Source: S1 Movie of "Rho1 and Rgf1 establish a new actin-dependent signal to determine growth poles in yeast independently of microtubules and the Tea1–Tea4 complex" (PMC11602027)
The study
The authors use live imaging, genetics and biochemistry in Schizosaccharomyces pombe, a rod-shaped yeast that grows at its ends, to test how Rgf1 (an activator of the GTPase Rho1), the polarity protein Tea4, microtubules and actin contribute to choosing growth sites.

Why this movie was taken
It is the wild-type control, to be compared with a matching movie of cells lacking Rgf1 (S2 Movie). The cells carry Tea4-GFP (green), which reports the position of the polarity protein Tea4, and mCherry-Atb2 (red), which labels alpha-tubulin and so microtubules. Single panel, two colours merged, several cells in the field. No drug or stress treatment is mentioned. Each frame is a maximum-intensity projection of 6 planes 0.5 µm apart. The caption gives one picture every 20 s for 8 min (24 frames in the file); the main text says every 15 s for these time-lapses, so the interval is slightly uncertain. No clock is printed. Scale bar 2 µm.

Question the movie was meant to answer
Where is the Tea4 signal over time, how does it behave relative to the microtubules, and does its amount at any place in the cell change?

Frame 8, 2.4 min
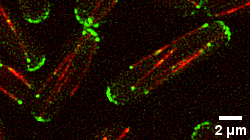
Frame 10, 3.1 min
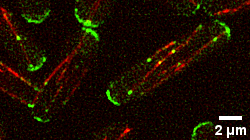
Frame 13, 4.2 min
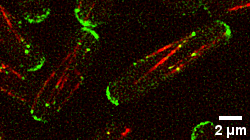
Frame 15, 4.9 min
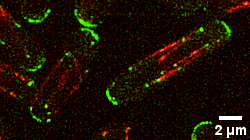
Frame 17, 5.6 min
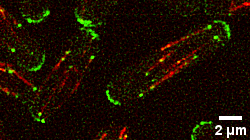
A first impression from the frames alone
Tea4-tipped microtubules repeatedly reach the same boundary but leave no lasting Tea4 there. Seen: a bright Tea4 dot at a microtubule tip reaches a boundary by about 2.8-3.1 min, and the filament later withdraws. A second Tea4-tipped filament grows from about 4.2 min, stays near the same place at 5.2-5.9 min, then retracts about 1.4 µm by 6.3 min. No Tea4 arc is visible there before, between or after the visits, although caps nearby persist. Known: Tea4 retention at ends depends on cortical anchors. Inference: this cortex may lack anchoring capacity (cell side, immature end or a contact site), so arrival alone does not make a mark. This would separate delivery from capture within wild-type cells and is not covered by the notes. The cell outline is not visible, so the stopping point may not be cortex.

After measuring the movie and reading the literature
Microtubules deliver Tea4 but leave no cap
In one normal yeast cell at the picture's edge, a microtubule carrying the polarity protein Tea4 stopped twice near a neighbouring cell and left no lasting mark, but Tea4 dots that pause away from caps usually vanish in this movie, and the true cell end may be hidden or out of focus.

Fission yeast microtubules carry Tea4 to the cell ends, where anchors hold it in a cap. The first reader saw a wild-type cell in which Tea4-tipped microtubules reach a boundary and leave nothing behind, and proposed cortex that lacks anchoring capacity.

The tests that would decide this cannot be run: there is no membrane marker, no z-slices and no anchor signal. The one test of specificity that could be run came out against the idea. Across the movie, 54 Tea4 dots paused away from persistent caps, and in 51 the signal was low by the third frame afterwards, including in cells with good caps. Vanishing after a pause is ordinary here.

What is seen is narrower than the claim. In one cell, one bundle made two assessable visits, in frames 9-10 and 14-18, and withdrew 1.2 µm after the second. Green at the stop rose to 73 and 120 and fell to 13-14 in the frame after each visit, within the interior range; it was marginally raised in frame 21 with a neighbour's dot close by. The retreating tip still carried a Tea4 dot, so some Tea4 may never have been released. At the second bundle's stop, dots from two cells merge and signal lingers, so nothing can be concluded.

The lack of a cap is also seen. The persistent signal in the contact zone is 21.5. Of 13 end regions examined, nine are bright, two dim and two capless, this one and a fragment at the bottom edge.

Why there is no cap is untested. The cell runs into its neighbour's flank and its end cannot be outlined. A pole lying over or under the neighbour could miss a stack of about 2.5 µm, although Methods state that stacks cover the cell and the bundles are in focus. I put geometry first, at about half. An ordinary pause short of the end and a real Tea4-poor end share the rest. The 40-60 s stay fits the paper's 43 s dwell at tips, but pauses elsewhere last as long. Touching a neighbour does not abolish caps in the one other touching pair.

Separating delivery from capture is the source paper's own point, made with cells lacking Rgf1. The nearest earlier work mapped off-centre Tea1 deposits in wild type and modelled their recycling. What remains new is a single capless outline of unknown cause. The raw z-stack with a wall marker would settle it.

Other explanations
1. Ordinary pause or catastrophe in the cytoplasm or along the side, no end contact (about 25%, raised after). For: 3-frame pauses followed by complete loss occur elsewhere, in cells with caps; the upper stop is about 0.4 µm short of the extrapolated neighbour flank (by eye); a dot retreats with the tip. Against: visits stop within about 0.3 µm of each other (n = 2).
2. Real contact with Tea4-poor cortex or cortex away from the cluster centre (about 25%). For: a stay of 2-3 frames (40-60 s) fits the paper's 43 s mean, though pauses elsewhere last as long; the Mod5 paper says packets far from the centre recycle. Against: no membrane marker; plotted wild-type ends go low (about 0.15-0.3 of the mean, by eye) but not visibly to zero.
3. Detection limit, can accompany any of these: a packet is about 80 Tea1 molecules against about 1510 per tip. It does not explain a missing whole cap.
4. Dots belong to the neighbour: unlikely for the upper bundle (separate paths); not excluded at the lower site.

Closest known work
PMC3094757 (Mod5/Tea1 landmark; opened): nearest. Same: wild-type microtubules deposit Tea1 packets far from the tip centre (211 events, 8 tips), and its model says stray packets recycle to the cytoplasm. Differs: Tea1, ends that have caps, and recycling of stray packets is a model statement.
PMC11602027 (source; opened): same markers; loss after retraction is reported for rgf1 deletion.
PMC6216294 (opened by keyword): the carrier Tea2 leaves plus ends after catastrophe; microtubules dwell at cell ends, then shrink.
PMC4737401, PMC6120479, PMC4154295: search openings only.
Left as new: one capless outline next to a neighbour in one wild-type cell, cause untested.

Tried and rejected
Specificity test over all pauses: came out against a special site (54 pauses). Hidden cap sought by time-median: none. Outline from haze: side edges visible, end not resolved. Low haze as a sign of defocus: 4-10 here against 7-15 in the capped neighbour, does not discriminate. Contact inhibition as sufficient cause: against, 1 of 1 touching pair has caps. Poor delivery: against, dots as bright as elsewhere. Dwell time as proof of end contact: dropped, since 12 pauses elsewhere or here last 3 or more frames. Lower stop: untestable, dots of two cells merge.

